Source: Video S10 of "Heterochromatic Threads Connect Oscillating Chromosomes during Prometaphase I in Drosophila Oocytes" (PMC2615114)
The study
The authors film living Drosophila melanogaster oocytes in meiosis I, and also examine fixed ones, to study how homologous chromosomes that have not recombined (achiasmate homologs, which lack chiasmata holding them together) behave on the spindle before metaphase arrest.

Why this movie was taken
It shows one oocyte from an FM7 nod[b17]/nod[a] female. The balancer FM7 suppresses X recombination, so the X chromosomes are achiasmate. The nod mutations impair Nod, a kinesin-like protein that generates the polar ejection force, which pushes chromosomes towards the middle of the spindle. The oocyte, at about stage 13, was dissected and injected with OliGreen (DNA, green) and rhodamine-conjugated tubulin (spindle microtubules, red). Single panel, both colours overlaid; by the general methods, each frame is a maximum projection of 10 confocal planes 1 µm apart, filmed at 23-24°C. The printed clock runs from 0.00 to 81.54 min over 112 frames, about 44 s apart. No scale bar is visible.

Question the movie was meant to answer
When Nod function is impaired, where are the chromosomes relative to the spindle and to each other, and does this change over time?

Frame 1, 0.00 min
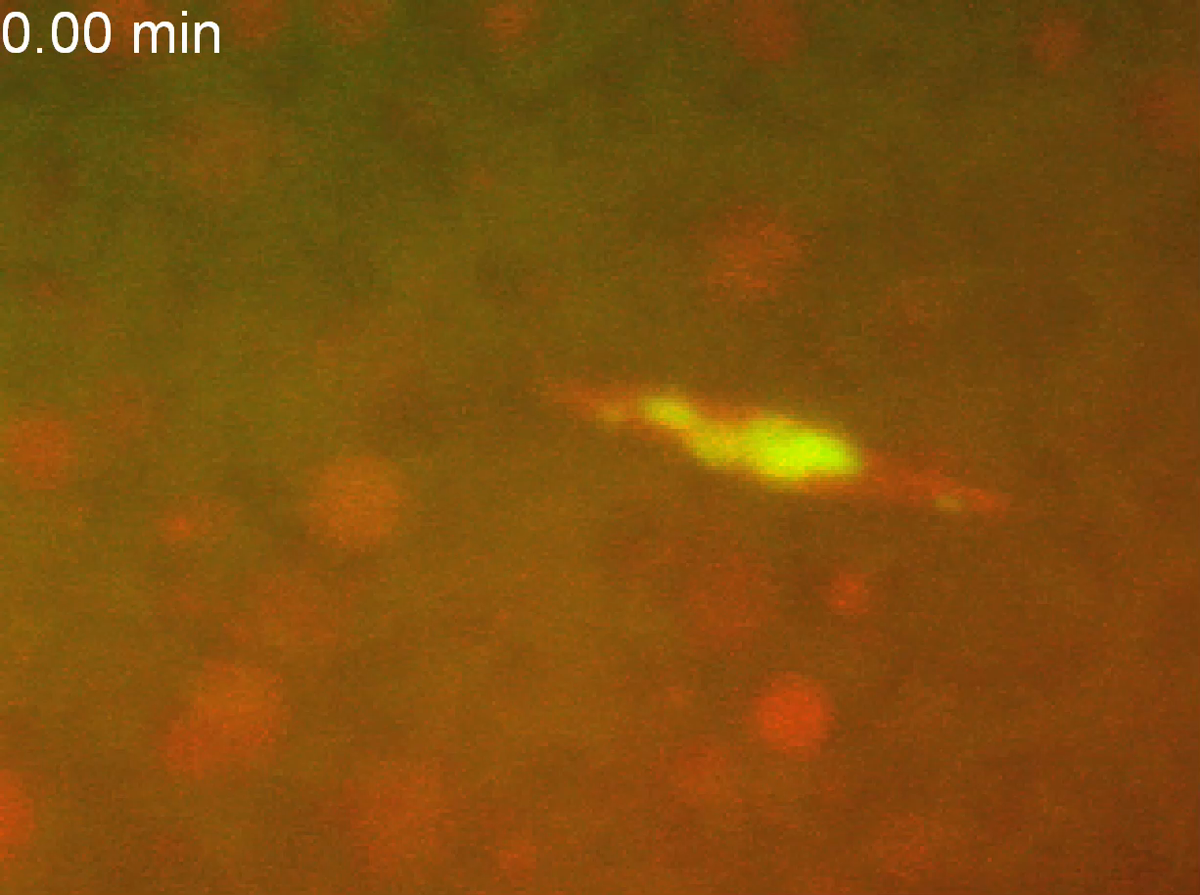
A Drosophila oocyte is in meiosis I, with its chromosomes on a spindle that in this species forms without centrosomes: microtubules gather around the chromatin and are bundled by motors into two tapered poles. Normally, chiasmata hold the recombined autosomes together, so that opposing poleward pulls balance near the spindle middle. The tiny fourth chromosomes never recombine, and here FM7 leaves the X pair without chiasmata too; from other work, such homologs rely on heterochromatic pairing. They also rely on Nod, which rides on chromosome arms and pushes them away from the poles. With Nod impaired, the movie asks whether unlinked chromosomes can stay near the middle and near their partners.

The spindle is already bipolar, a slim rhodamine-tubulin spindle with pointed ends. Most OliGreen-stained DNA sits compactly around its middle, probably including the autosomes, but the chromosomes are not all gathered there. A lobe stretches from the mass toward one pole, still joined to it, and may be X chromatin. A small, faint spot lies beyond the lobe, and a similar one sits near the opposite pole, clearly apart from the mass. Their size and opposed positions suggest the two fourth chromosomes, though DNA dye cannot identify them. Poleward displacement fits weak ejection force, but one frame cannot show whether it lasts.

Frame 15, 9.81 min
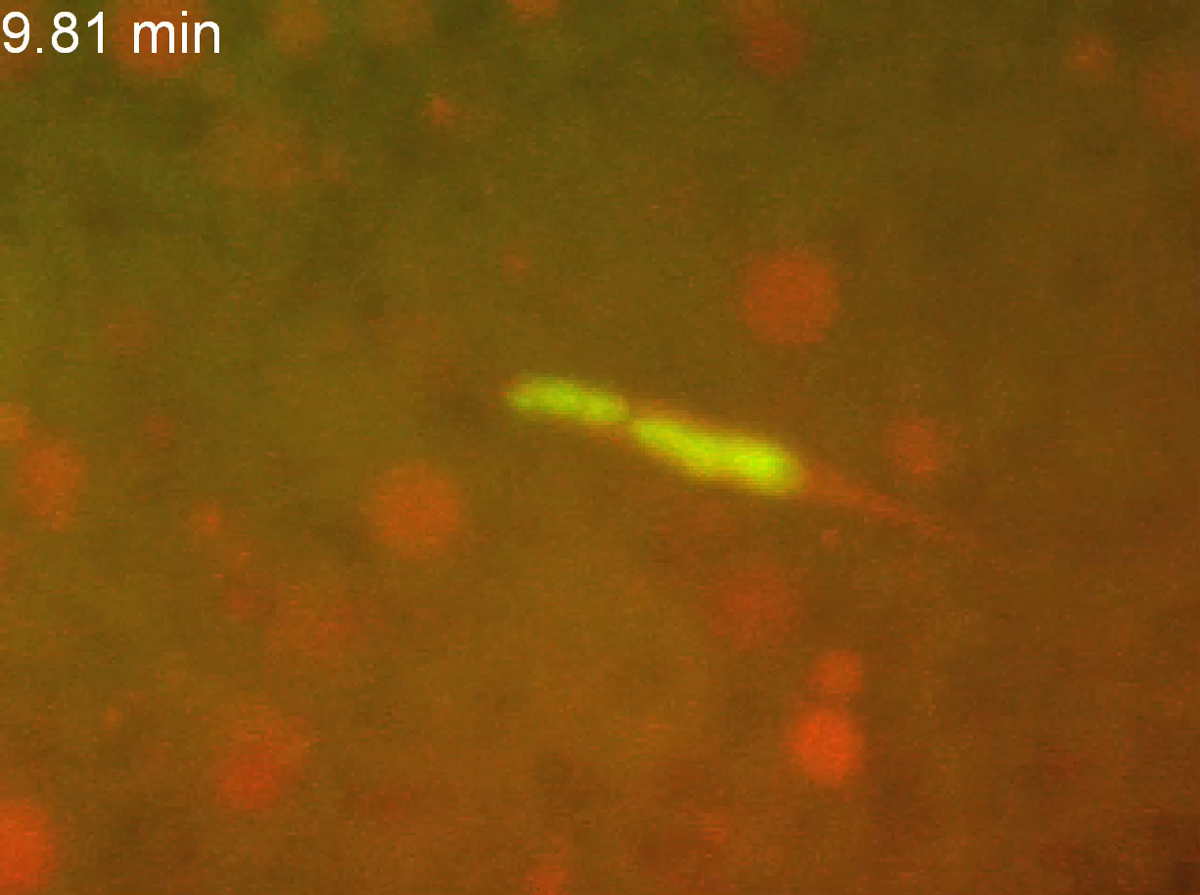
The unlinked chromosomes keep moving along the spindle instead of settling, and two pieces of chromatin have now moved out of the main mass on the same side. Early on, a second lobe extended toward the pole opposite the first, as expected if two X chromosomes were pulled to opposite poles. By about 6 min it had drawn back into the mass, so displacement is reversible. The first lobe then detached cleanly by 7.71 min with about a sixth of the OliGreen signal, a plausible amount for one X. Within about 1.5 min a second piece stretched out of the mass and joined it. The elongated body at 9.81 min therefore carries about a third of the signal, probably too much for one X, and it reaches its pole with only a narrow, dim neck or gap next to the mass. Both X chromosomes may have gone to the same side; the uneven split also argues against ordinary anaphase.

The small, presumed fourth chromosome on that side stayed beyond the detached lobe until about 8.4 min and then merged with the lengthening body. Its counterpart moved from near the other pole to beside the mass by 4.91 min, then disappeared from view, perhaps by joining it. Weak ejection force probably leaves poleward pulls poorly opposed, though other motors may still return chromosomes.

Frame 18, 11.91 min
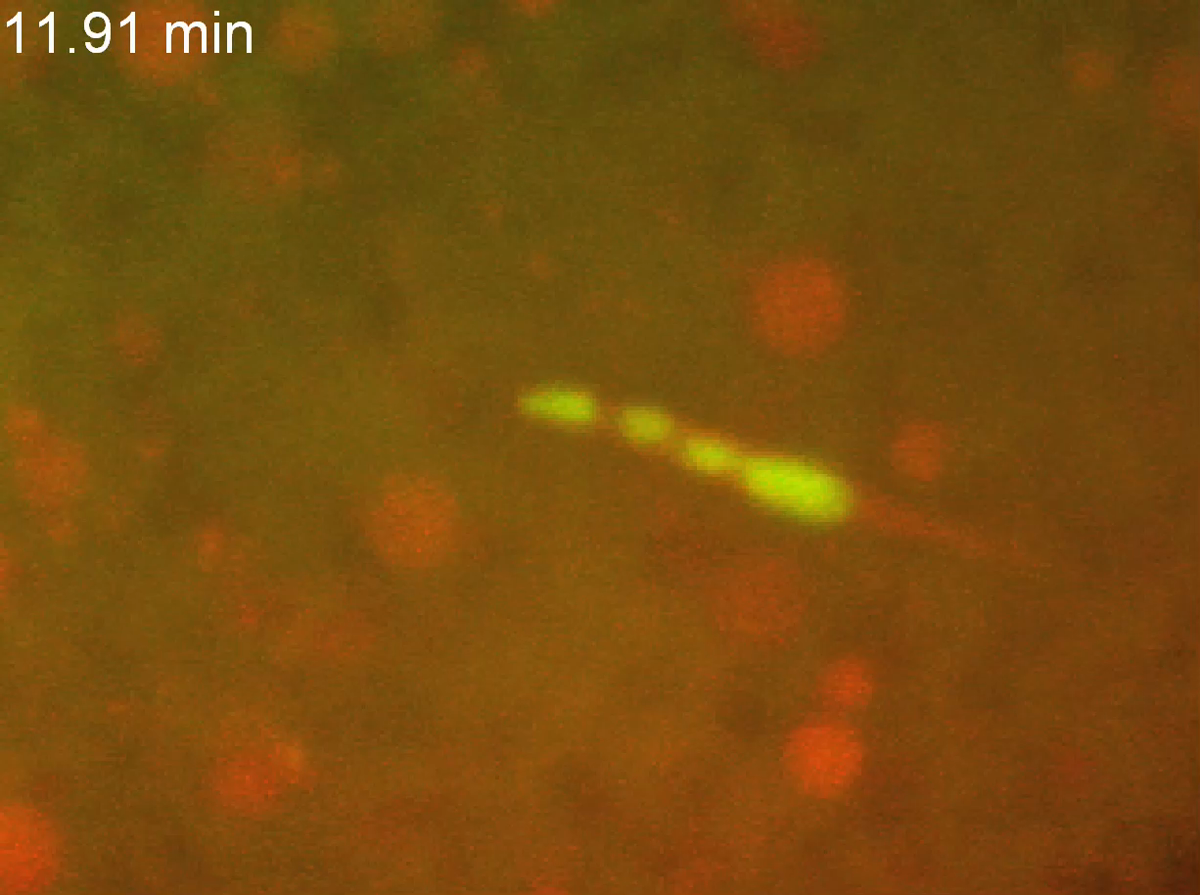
The chromatin on one half-spindle is separating again into a row of distinct bodies, as expected if the detached material was two chromosomes lying end to end. By 10.51 min it had narrowed partway along. Its outer part then stayed near the pole while its inner part moved back toward the middle, leaving a clear gap by 11.21 min. The main mass shifted toward the opposite pole by a similar amount and became more compact, leaving a small lobe still joined to it by a neck. Faint rhodamine-tubulin continues through the gaps, so the bodies still share one spindle.

The inner body carries several times the signal of the earlier faint spots and sits on the side facing the mass, so it is probably not a fourth chromosome. The polar and inner bodies could be the two X chromosomes on the same half-spindle. The lobe holds a similar amount of DNA again, so the row as a whole may hold more than the X pair, and some autosomal chromatin may be stretched toward this side. The other half-spindle shows no separate chromatin. Impaired Nod could let poleward pulls dominate. Because the inner body and the mass moved together, the force toward the middle may act on both, through shared microtubules or a connection too thin to see.

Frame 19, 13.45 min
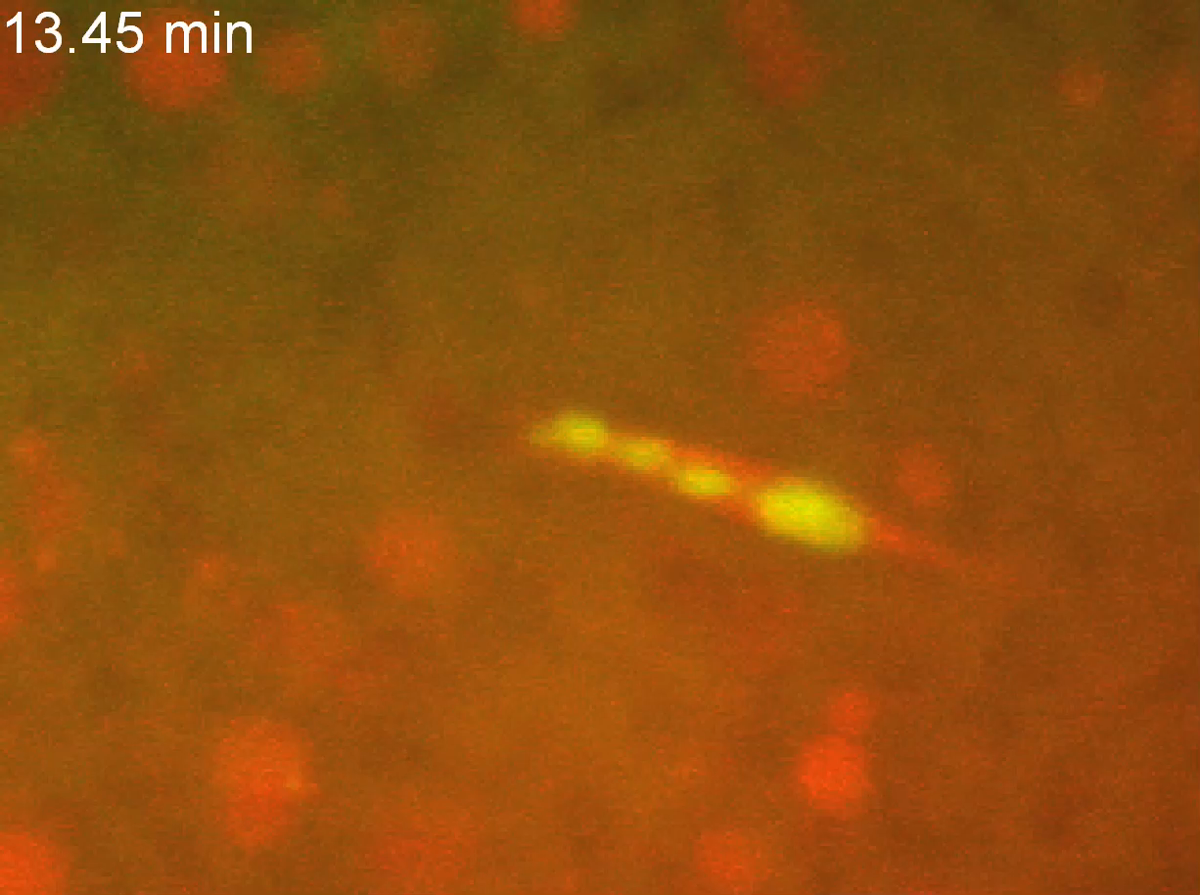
The last lobe has now left the main mass, so three chromatin bodies lie in a row on the same half-spindle. The lobe's neck has disappeared and a gap has opened, while the polar body moved slightly inward and closed much of its gap with the inner one. The detached bodies are therefore drawing closer together as they separate from the mass.

The three bodies are too large for the row to be two X chromosomes and a fourth. Each carries at least several times the OliGreen signal of the small spots seen earlier, and together they hold about half of the total, whereas the X and fourth chromosomes should make up only about a quarter of the DNA. Overlap in the projection makes the compact mass look poorer than it is, so the excess is uncertain. Still, one body probably contains autosomal chromatin, perhaps a bivalent stretched along the spindle or an autosome pair that did not recombine. If the other two are the X chromosomes, the partners share one side instead of facing opposite poles. Rhodamine-tubulin bundles run beside the bodies and across the new gap, so microtubules still span the spindle; the apparent brightening is uncertain because the background rose too.

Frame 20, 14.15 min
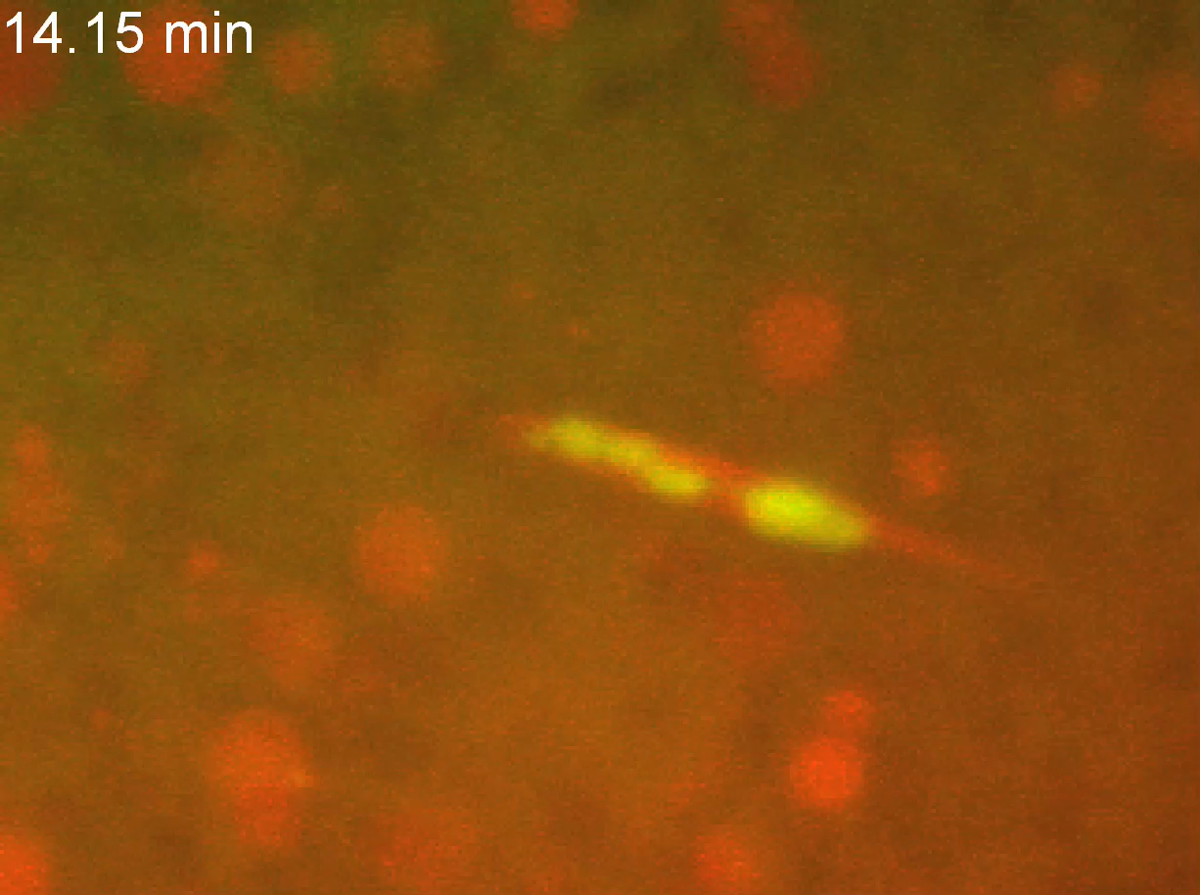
The unlinked chromosomes are gathering on one half-spindle. The former lobe has moved farther poleward, and its gap with the main mass has widened. Because the polar body hardly moved, the other two closed up behind it, and the three now form a nearly continuous chain of OliGreen-stained chromatin in which each body can still be made out. In about 40 s, the lobe's poleward travel fits a pull poorly opposed by Nod. The contact could reflect heterochromatic association between partners, but crowding in the tapering half-spindle or overlap in the projection would look similar.

The main mass has lengthened along the spindle, with a dimmer, narrower end toward the opposite pole. Probably the linked autosomes are under tension from both sides, or a chromosome hidden in the mass, perhaps the fourth that vanished there, is starting to shift poleward. Rhodamine-tubulin still bridges the widened gap, so the groups are separating within one intact spindle.

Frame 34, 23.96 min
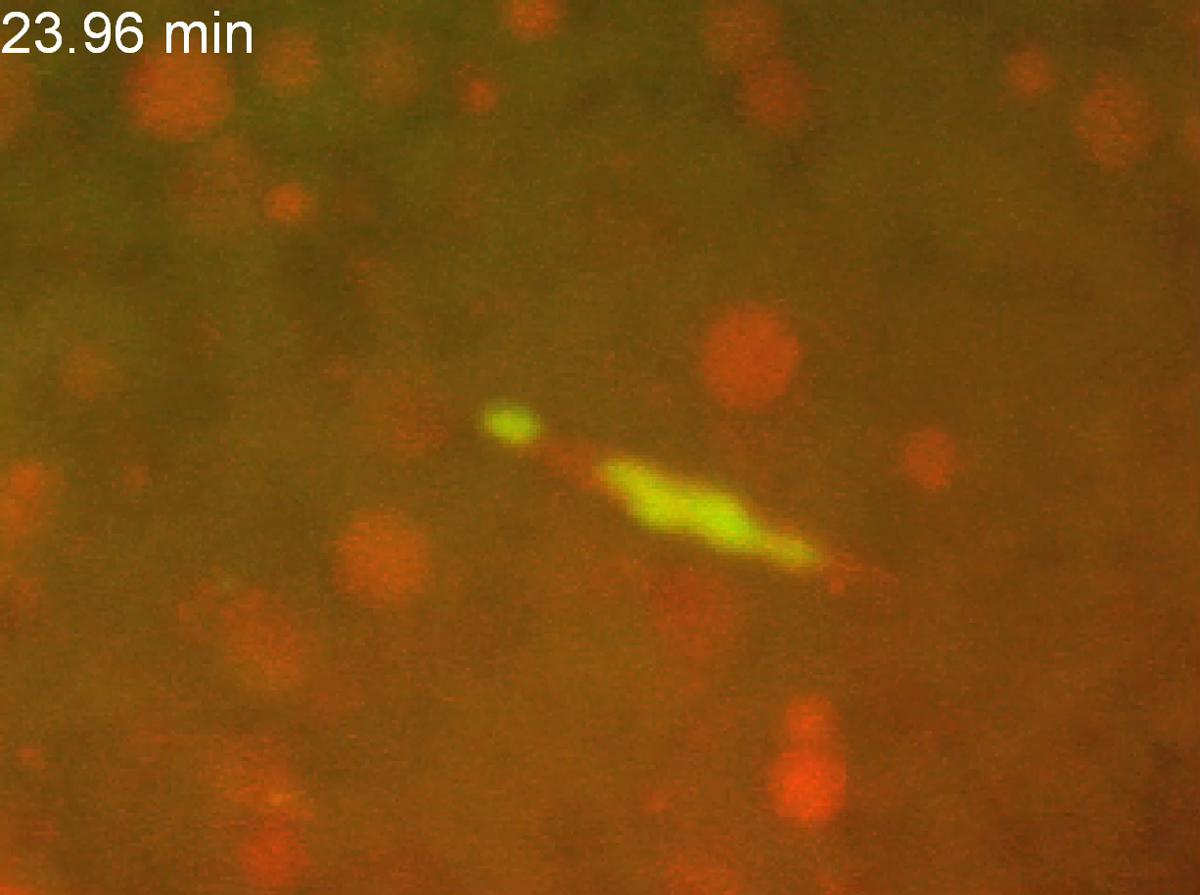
The gathering of chromosomes on one half-spindle proves temporary: two of the three bodies return to the main mass while the third stays out at its pole. By 15.55 min the former lobe had moved back toward the mass, and by 17.65 min the inner body had parted from the polar body, leaving an elongated mass. So contact within the chain did not bind all three together, which favours crowding over stable partner association.

The mass is still restless. A lobe pulled partly out toward the polar body around 20.5 min and merged again by 22.56 min. Now a narrow arm of chromatin reaches toward the opposite pole. It holds about an eighth of the OliGreen signal, far more than the small spots seen earlier, so it is too large for a fourth chromosome alone. The polar body and this arm are probably the two X chromosomes, now pulled toward opposite poles, although a stretched autosome remains possible. Returning bodies imply a force toward the middle, perhaps residual Nod, other motors or microtubule attachments to the opposite pole, that does not hold chromosomes there. Rhodamine-tubulin still spans the gap to the polar body, which sits at the visible spindle tip.

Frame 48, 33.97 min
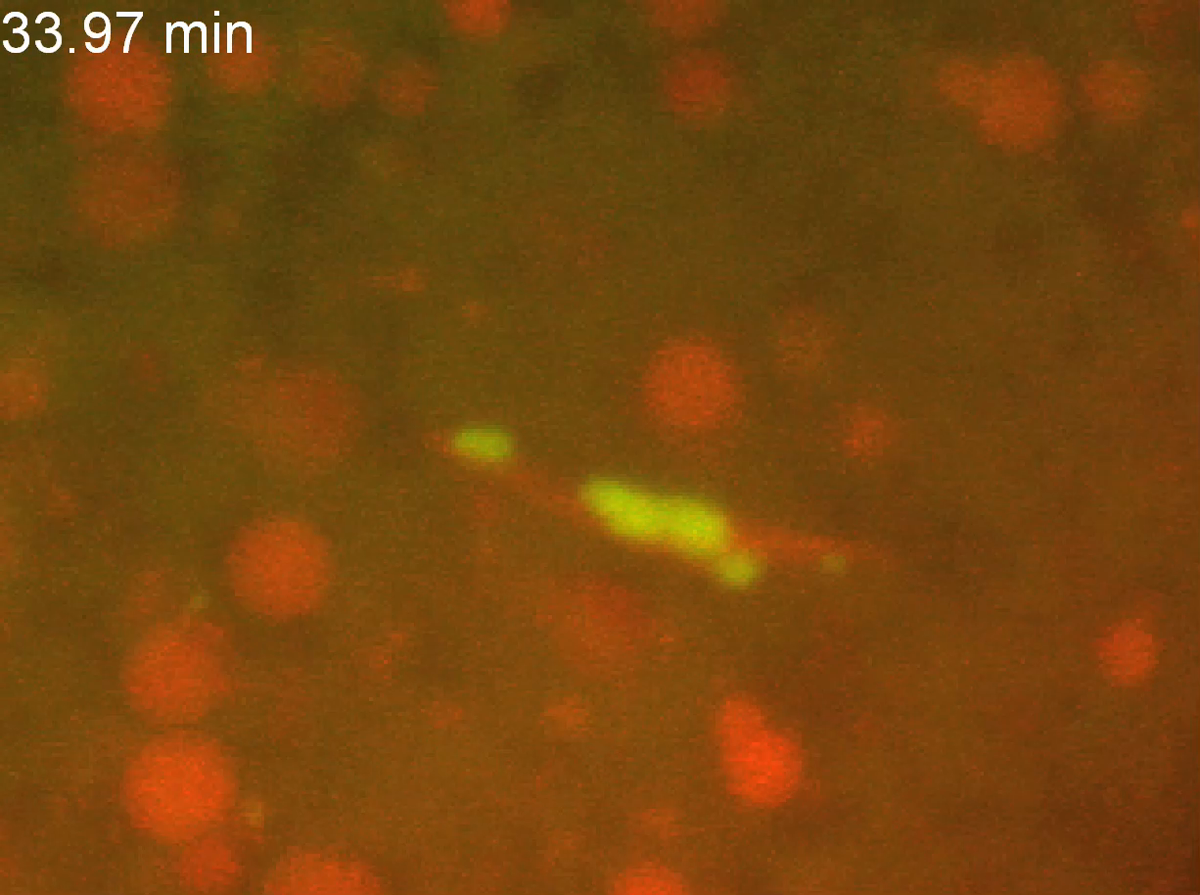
The unlinked chromosomes now occupy both half-spindles, but only one side holds its position. The arm reaching toward the opposite pole broke away from the main mass by 25.36 min and approached that pole by 28.86 min. For a few minutes, two similar-sized bodies faced opposite poles with the mass between them, as expected if they are the two X chromosomes. The newly detached body then reversed, and by 32.57 min it was back against the mass, where it still sits slightly off the spindle axis.

As it returned, a tiny, faint OliGreen spot was left near that pole. Its size suggests a fourth chromosome, perhaps one carried out alongside the larger body, which strengthens the guess that the larger body is an X. The original polar body has stayed near its pole throughout. So impaired Nod does not simply strand chromosomes at the poles: poleward pulls and restoring forces probably alternate on each chromosome independently. Once the arm had left, the mass resolved into two near-equal lobes, each about a third of the OliGreen signal and joined to each other, as expected of two autosomal bivalents. It stays central on a continuous rhodamine-tubulin spindle.

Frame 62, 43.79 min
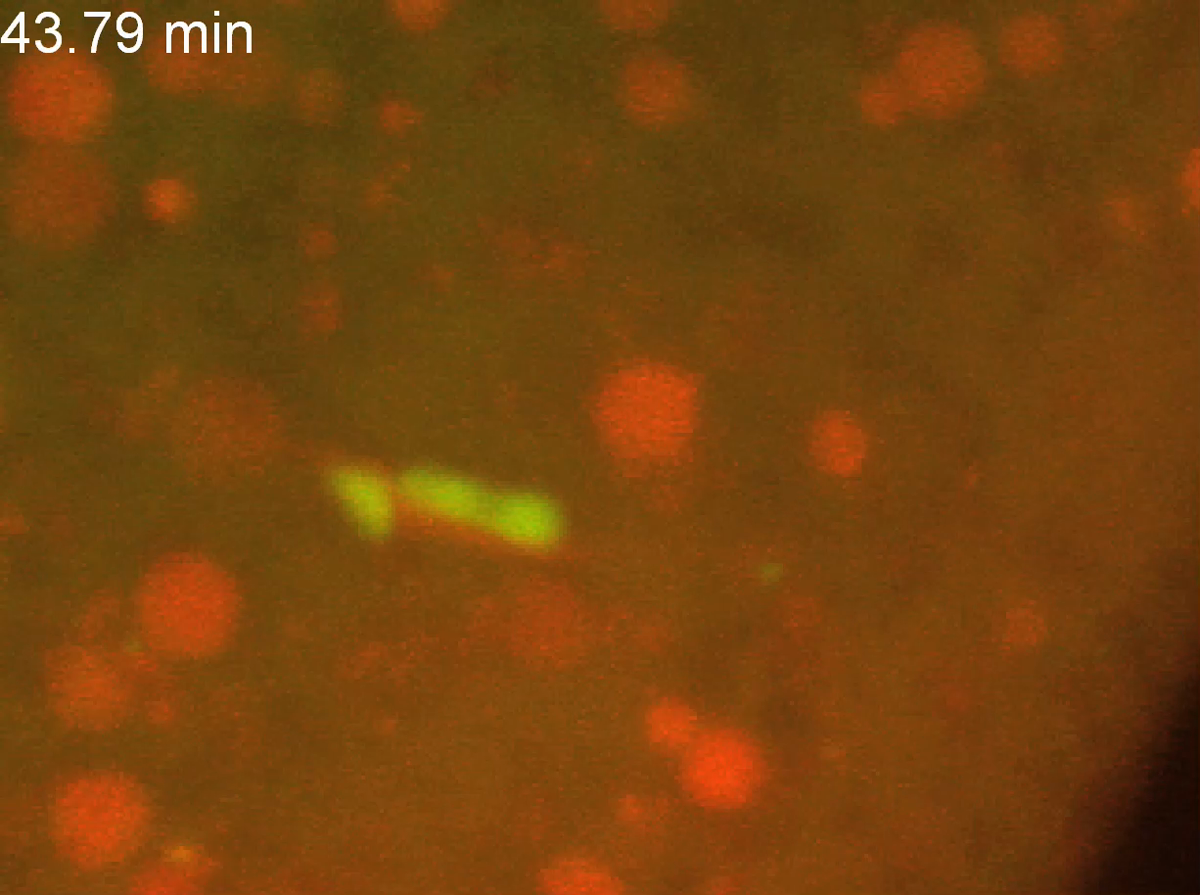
One presumed X chromosome has crossed the spindle midzone, so both X chromosomes are probably now near the same pole. The body that had returned from the opposite side slid along the flank of the two-lobed mass as a bulge, past its far lobe at about 35 min and its middle at 36.07 min. It emerged on the other side by 36.77 min and separated by 37.47 min. Because it stayed visible throughout, it is very probably the same chromosome, which therefore switched half-spindles in about 4 min, perhaps by reorienting its kinetochore. It ran beside the presumed autosomes, not through them. By 40.28 min it had joined the polar body in one broad clump, which may reflect renewed heterochromatic pairing or simple crowding.

Between 40.28 and 42.38 min the mass moved close to the clump, which hardly shifted, so the presumed autosomes no longer sit centrally. The tiny presumed fourth chromosome moved out on the opposite side and reached the visible spindle tip by about 41 min. Rhodamine-tubulin there then faded from view, and the spot now lies beyond it, although microtubules may be too sparse or out of focus to see. Impaired Nod probably leaves both partner orientation and chromosome position unstable.

